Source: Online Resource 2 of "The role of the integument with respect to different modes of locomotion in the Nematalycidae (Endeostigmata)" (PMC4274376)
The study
The authors compare the body surface of several genera of elongated, worm-like soil mites by low-temperature scanning electron microscopy, and film live Osperalycus tenerphagus to help interpret how surface features are used in movement. Earlier work on locomotion in this family covered only the very long genus Gordialycus.

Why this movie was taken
It is one of several films of live O. tenerphagus at different life stages. It shows a protonymph (an early nymphal stage), untreated and unstained, on a small chunk of its native silty clay loam from Ohio. It was filmed through a stereomicroscope with a digital camcorder; colours are natural and there is a single view. In this family, legs I–II are separated from legs III–IV by a long anterior region, and another long region lies behind the genitalia, with the anus at its tip. No scale bar, clock or frame interval is given; adults are about 0.6 mm long. Many frames are repeats (about 361 distinct of 1082).

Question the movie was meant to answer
How does a protonymph move over and through soil, and what do its legs and the different regions of its body do as it moves?

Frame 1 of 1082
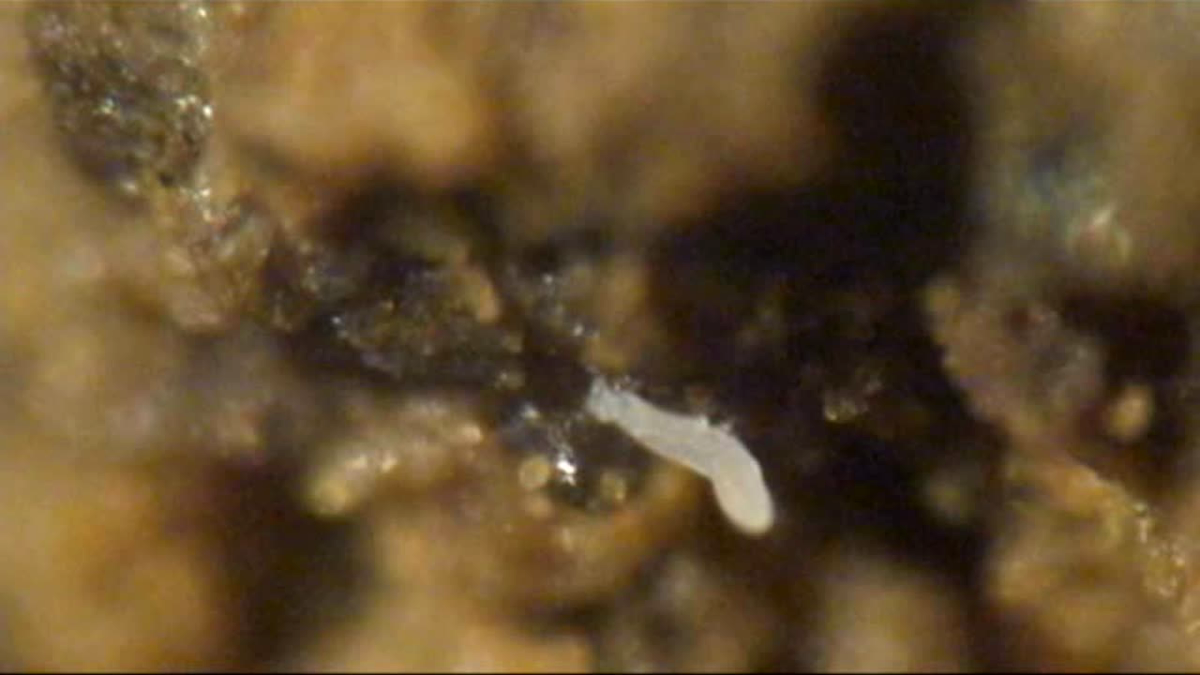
The animal is a protonymph of *Osperalycus*, a soft-bodied, worm-like mite resting in a crevice between soil aggregates. In acariform mites this is generally the first eight-legged stage. Its narrow, slightly translucent front end, with tiny projections that are probably mouthparts and legs I–II, points toward a dark gap in the soil. A little past halfway along the visible body, small stubs on one flank fit legs III–IV. The pale, smooth trunk between these two groups is the long anterior region, and the blunt lobe behind them is the post-genital region ending in the anus.

Such a body probably works as a fluid-filled tube: muscles shorten or bend one part, and the pressurised body fluid stiffens or extends another, while the flexible, folded cuticle allows the change in shape. In *Gordialycus*, earlier work described worm-like movement with little contribution from the legs. This much shorter mite may depend more on its legs, and the film can test how walking, stretching and bracing are shared among the regions.

At this moment the anterior trunk is nearly straight, while the posterior region is sharply flexed just behind the rear legs and looks plump. That shows the back end can bend separately from the front. One frame cannot say whether the flexed end is pushing, anchoring, steering or being dragged.

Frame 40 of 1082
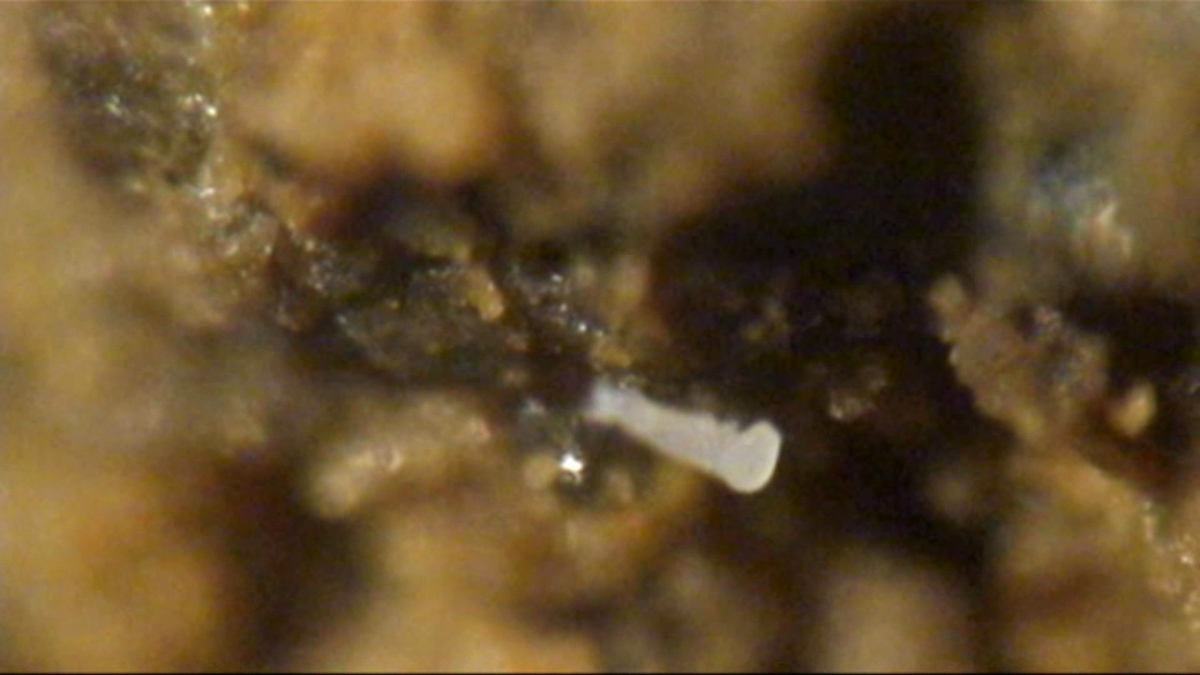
The protonymph holds its front end in place and swings its post-genital region across the crevice. For roughly the first half of the interval it keeps the earlier flexed posture. Then the rear lobe straightens almost into line with the trunk and folds over to the opposite side, toward the flank bearing legs III–IV. If those stubs mark the underside, this is a change from a backward arch to a ventral curl.

Muscles along the leg-bearing flank probably shorten while those opposite relax, with pressurised body fluid keeping the lobe plump as the soft cuticle creases at the bend. The hinge lies just behind the rear legs, while the anterior region changes little, which supports separate control of the two regions.

The lobe sweeps freely and the front end does not advance, so it is unlikely to be a firm anchor during the swing. It may be feeling for a surface to brace against. Its shorter outline at the end could partly be the bend tilting out of view rather than true contraction.

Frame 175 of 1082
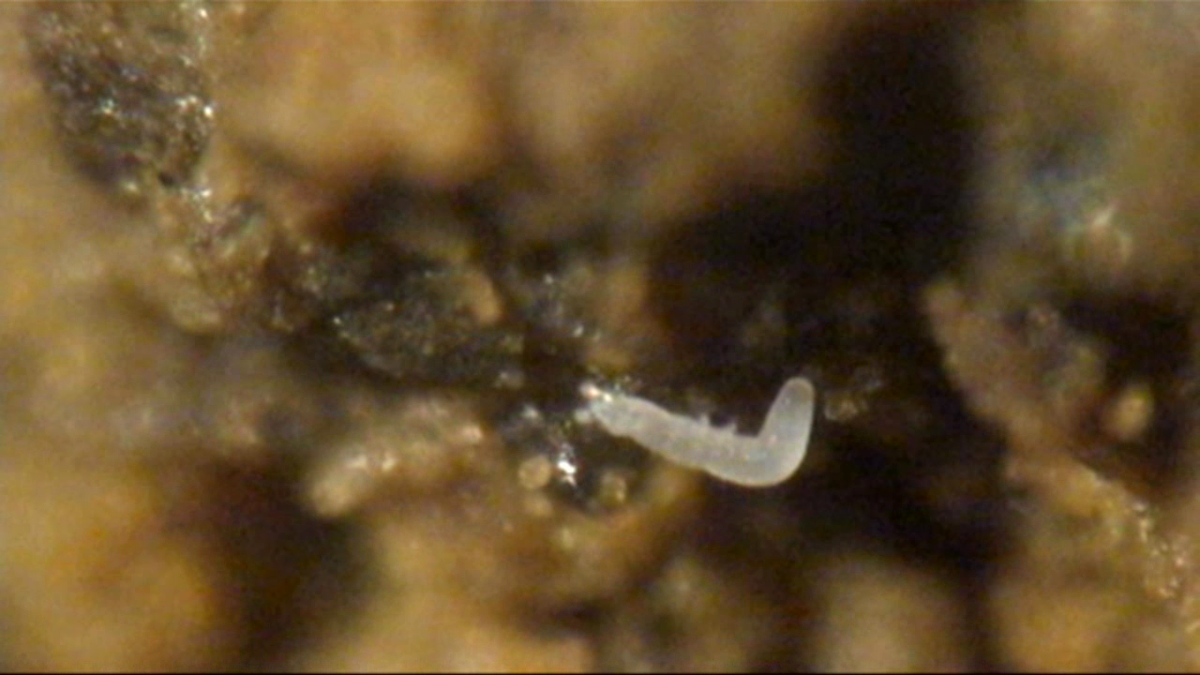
The protonymph repeats the swing of its post-genital region without travelling. It first unfolds the ventral curl until the whole body lies almost straight, then bends the rear lobe back toward the flank bearing legs III–IV. Most of the new bend forms quickly, tightens to roughly a right angle, and then is nearly held. The front end stays at the same soil edge throughout, with small projections, probably mouthparts and legs I–II, reaching against it.

Full extension shows a long, slender post-genital region, so much of its stubby look in the last note was foreshortening rather than contraction. The body measured along its bend changes little, which suggests muscles shortening on one side rather than a wave of whole-body stretching, with fluid pressure probably keeping the lobe firm.

The lobe tip ends near a soil grain, but contact is not clear. The mite may be searching for a foothold or trying to turn. Legs III–IV project freely beside the bend, with no obvious stepping.

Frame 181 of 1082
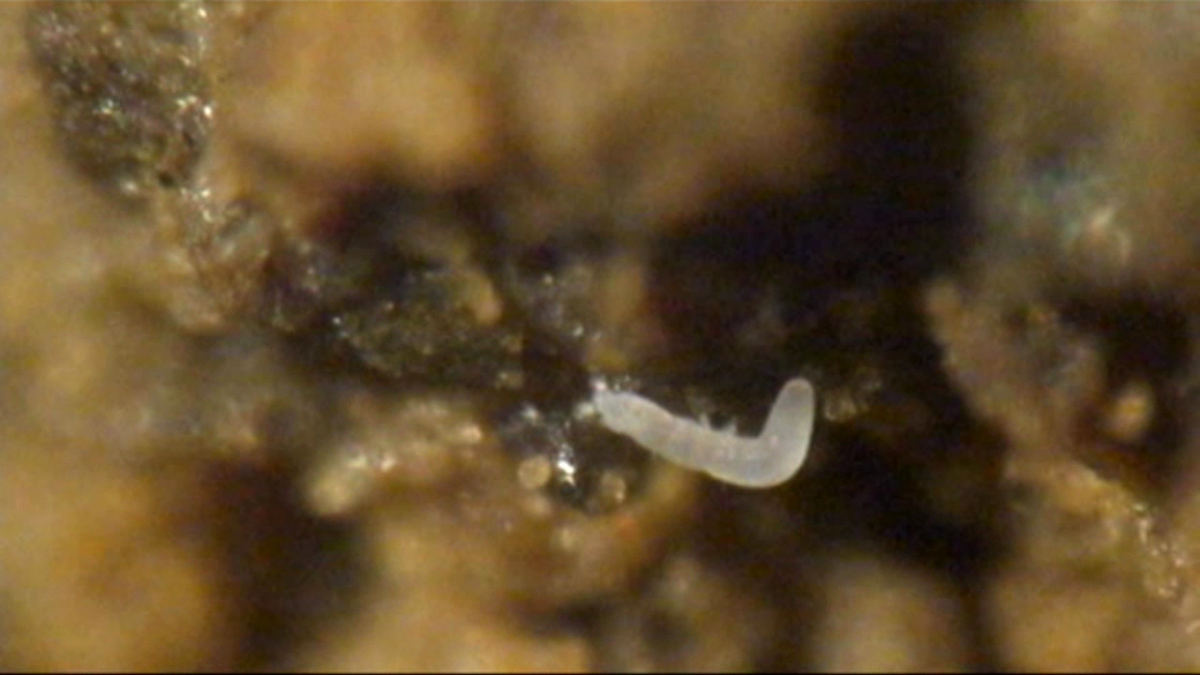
The protonymph holds its ventral bend over this very short interval. The post-genital region stays at roughly a right angle to the trunk, with its tip in nearly the same place beside the soil grain. Holding this posture probably takes sustained muscle tension on the leg-bearing flank, acting against pressurised body fluid that keeps the lobe smooth and firm. There is still no clear sign that the tip grips or pushes on the grain.

The only hint of activity is at the front, where the anterior end seems to draw back very slightly from the soil edge and looks a little blunter by the end, while the rear bend stays put. This could be a small shortening of the anterior region, or the front tilting or tucking in its mouthparts and legs I–II; the shift is too small to decide. Legs III–IV show no clear step, and the animal does not travel.

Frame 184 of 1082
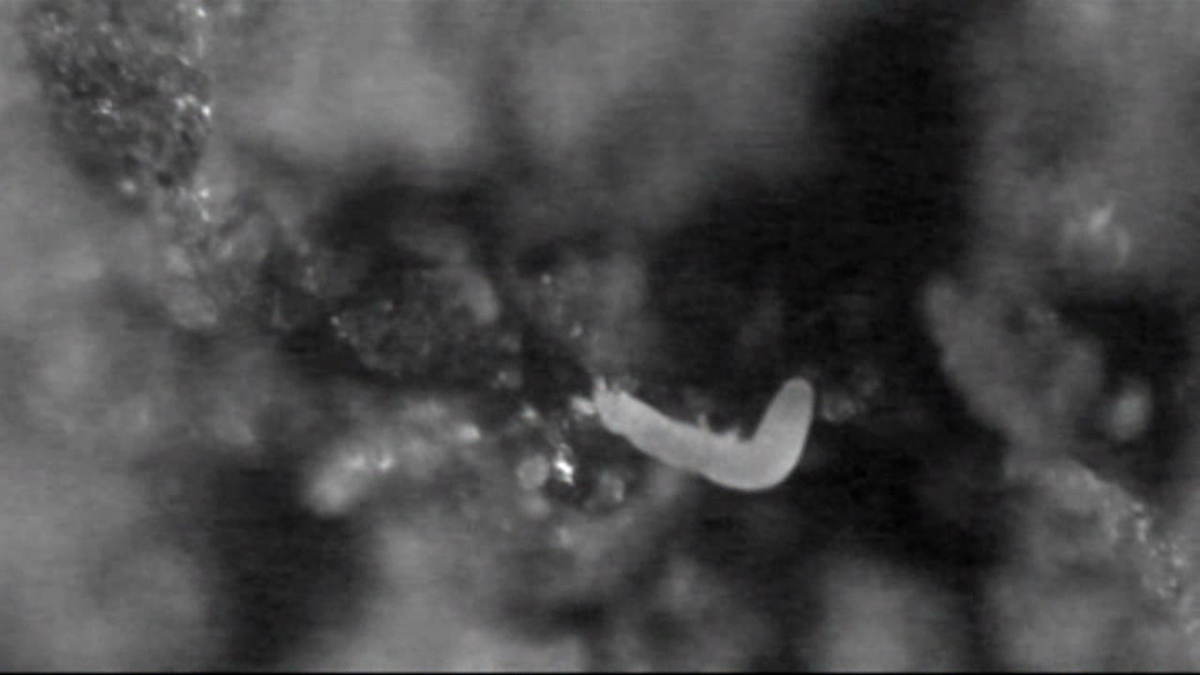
The protonymph keeps its posture over these few frames. The post-genital region remains curled toward the flank bearing legs III–IV, with its tip beside the same soil grain and no clear contact. The sudden loss of colour affects the soil as well as the mite, so it comes from the recording and does not reflect a change in the cuticle or body contents.

The front end also stays at the soil edge, with its small projections (probably mouthparts and legs I–II) still extended. The slight drawing back suggested in the last note does not continue, so it gives little support for a shortening of the anterior region. Legs III–IV still project beside the bend without a visible step. The mite is probably still holding the curl with steady muscle tension against its body fluid, but such a short interval cannot show whether this is a pause or bracing for the next movement.

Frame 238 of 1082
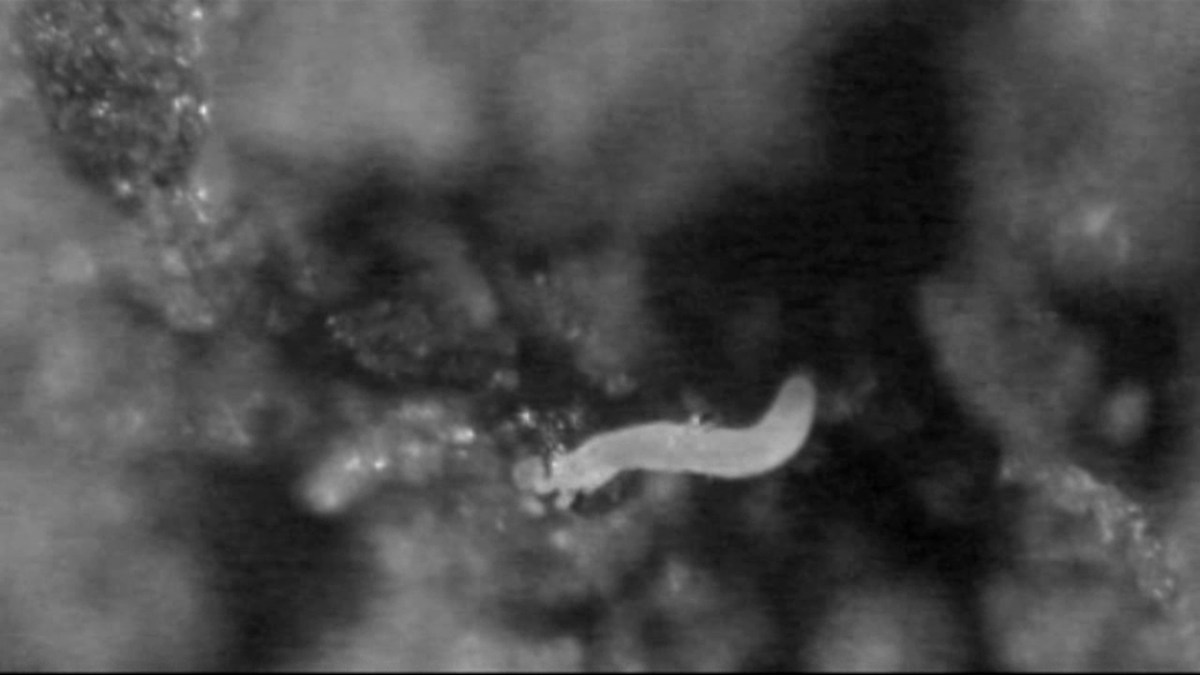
The protonymph now reverses the division of labour: it redirects its front end while the post-genital region stays nearly still. The anterior region leaves the soil edge where it had been working. It swings away from the flank bearing legs III–IV, first gradually and then further at the end, until it reaches neighbouring soil grains. The body becomes a shallow S, with its two halves curving in opposite directions.

Muscles on the flank opposite the legs probably shorten in the anterior region while the rear curl is held by tension on the leg-bearing flank. The front projections, probably legs I–II with the mouthparts, spread and reach ahead during the swing, which fits probing for a new foothold or route. Legs III–IV shift only slightly, without a clear step.

The rear tip stays in place as the curl opens somewhat late on, so it could now be a brace, although contact remains uncertain. The forward gain is mostly reorientation, perhaps with slight stretching.

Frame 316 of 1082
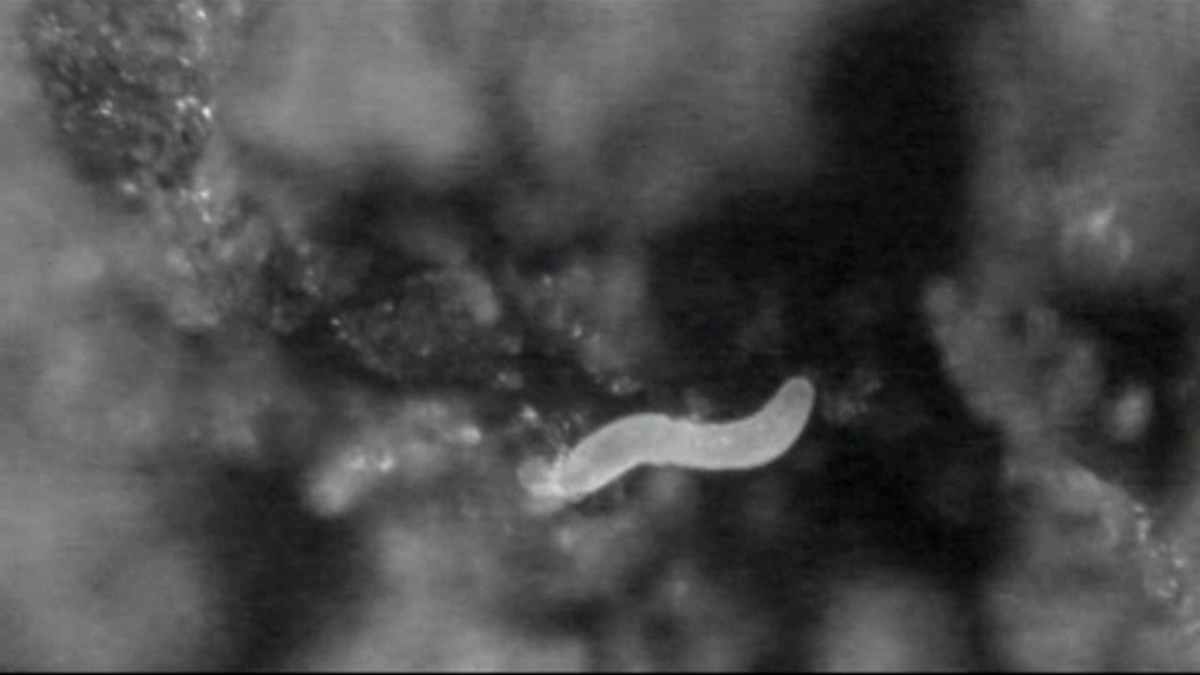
The protonymph works at the grains it reached with its front end, making little or no headway. It briefly flattens its S-shape, with the anterior end low over the grains and its projections hardly visible, then bends back into a clear S that it largely holds. Along the front, a slender projection, probably leg I or II, appears, disappears, stands out clearly again and is then lost from view. This fits repeated probing or attempts to grip, although body tilt or soil could also hide the legs.

The rear tip stays in almost the same place as the trunk flexes between the two ends. Opposing muscles along the flanks probably change the curvature while body fluid keeps the trunk firm. The steady tip makes rear bracing more plausible than during the free swings, but a gap to the grain still seems visible, and support from below cannot be judged. Legs III–IV become indistinct, perhaps folded or rolled out of view, so no step can be identified.

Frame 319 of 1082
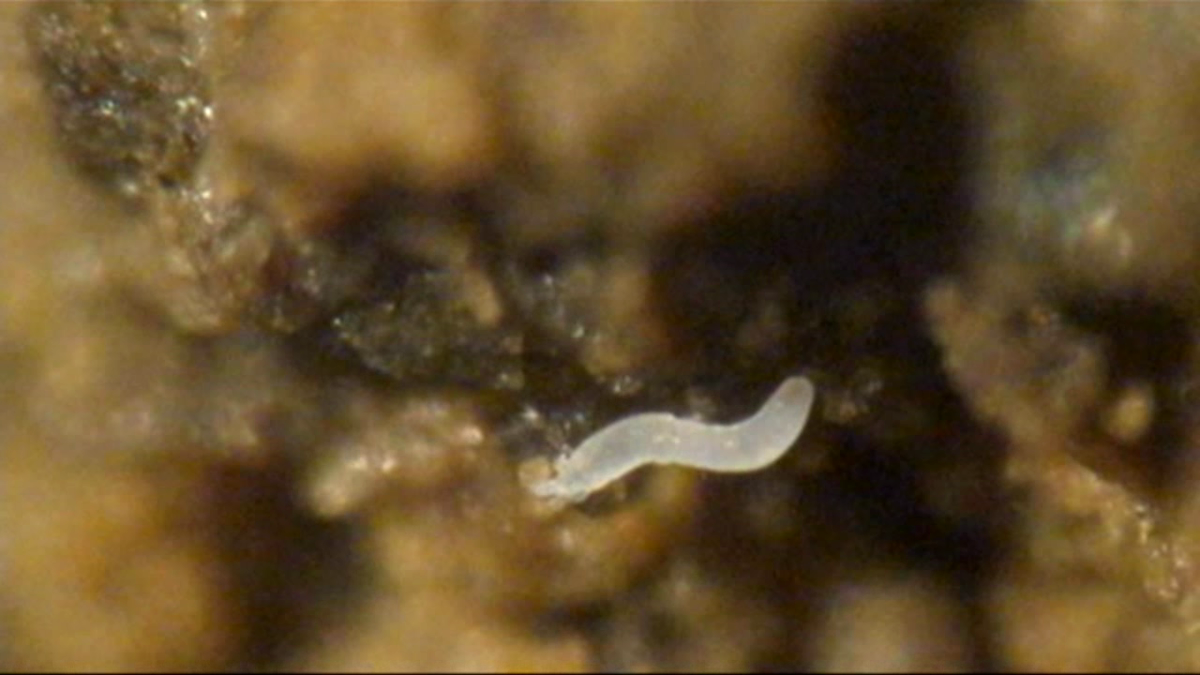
The protonymph holds its S-shaped posture over these few frames, with no measurable advance. The post-genital region keeps the same curve toward the leg-bearing flank, and its tip stays put with a narrow gap still visible beside the nearest grain. Muscles on opposite flanks of the two halves are probably keeping steady tension against the body fluid, but the hold is too brief to distinguish a pause from bracing. If the rear is braced, the support would have to come from below or along the trunk, because the tip is not clearly touching the grain.

The front end remains against its grains. Small projections, probably mouthparts and legs I–II, are easier to make out there, but colour returns to the whole recording, so this may be better contrast rather than the legs being extended again. A slight notch on the leg-bearing flank near mid-body persists and could be a cuticle crease or a folded leg. No step by legs III–IV can be identified.

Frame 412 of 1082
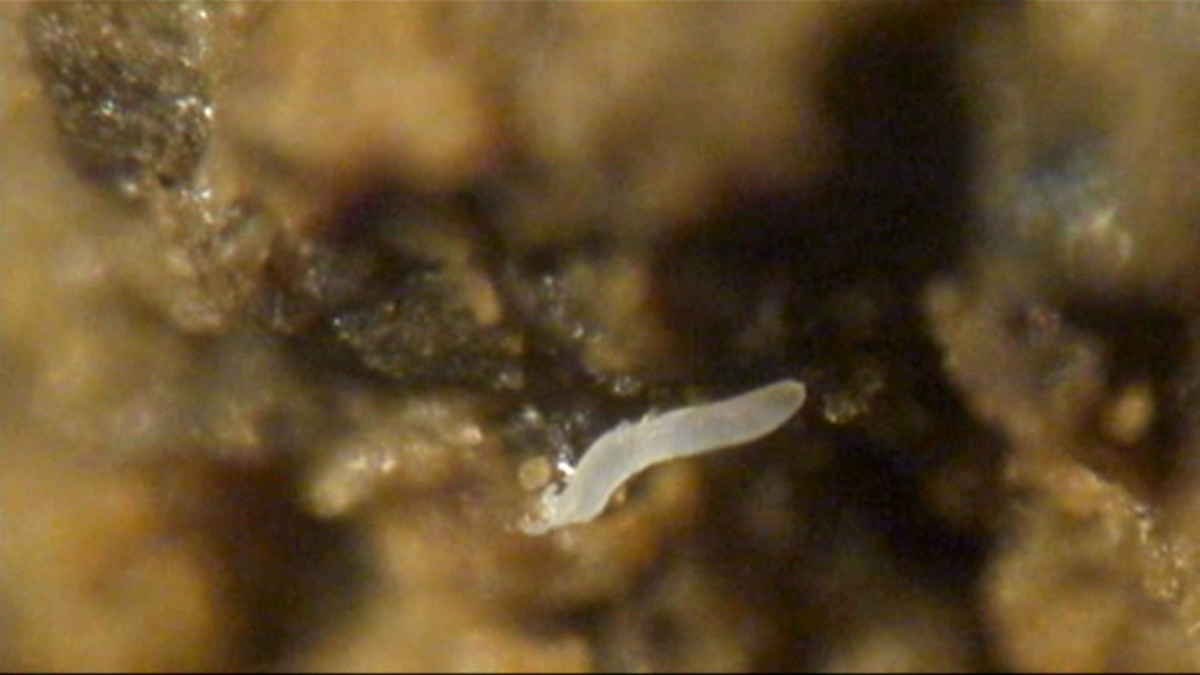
The protonymph unbends its post-genital region and redirects its front end past the grain it had been probing. The rear curl opens only slowly at first, then quickly, leaving that half nearly in line with the middle of the trunk. Meanwhile the anterior region bends further away from the leg-bearing flank and reaches onto the neighbouring soil surface.

Muscles on the leg-bearing flank of the rear probably relax while those opposite pull, with pressurised body fluid keeping the tube firm. The rear tip hardly shifts even as its bend disappears, so straightening may help carry the body toward the front. The gap to the grain remains, however, so any brace must lie elsewhere.

Two stubs, probably legs III–IV, reappear near mid-body and end slightly further forward, apparently carried with the trunk rather than stepping. With the rear straight, they sit close to the middle of the animal's length, so the post-genital region makes up nearly half of the body. A slight late extension of the front is visible, but tilt could explain it.

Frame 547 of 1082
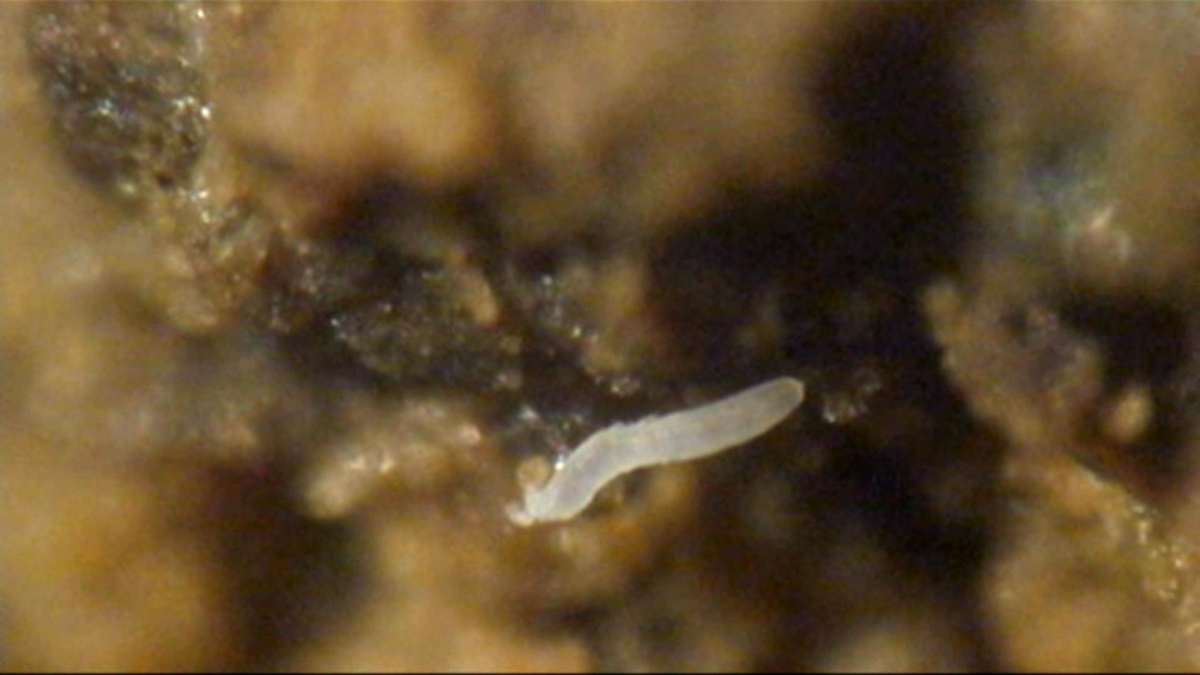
The protonymph works its front end back and forth against the same grain without gaining ground. The anterior end draws back and looks blunt, reaches out again as the trunk straightens, then withdraws once more before ending extended just past the grain. When it withdraws, the trunk ahead of legs III–IV arches more strongly, so much of the change in reach probably comes from bending and unbending. Some true shortening and fluid-driven lengthening could add to it, but tilt hides how much.

Small projections, probably legs I–II with the mouthparts, gather around the grain and then stretch beyond it. This fits probing, gripping or trying to get past it; feeding cannot be excluded, though no intake is visible.

The post-genital region stays nearly straight and its tip barely moves, so it may steady the body, without proving an anchor. The stubs of legs III–IV stand out early and then become low bumps, suggesting folding or a slight body roll rather than stepping.

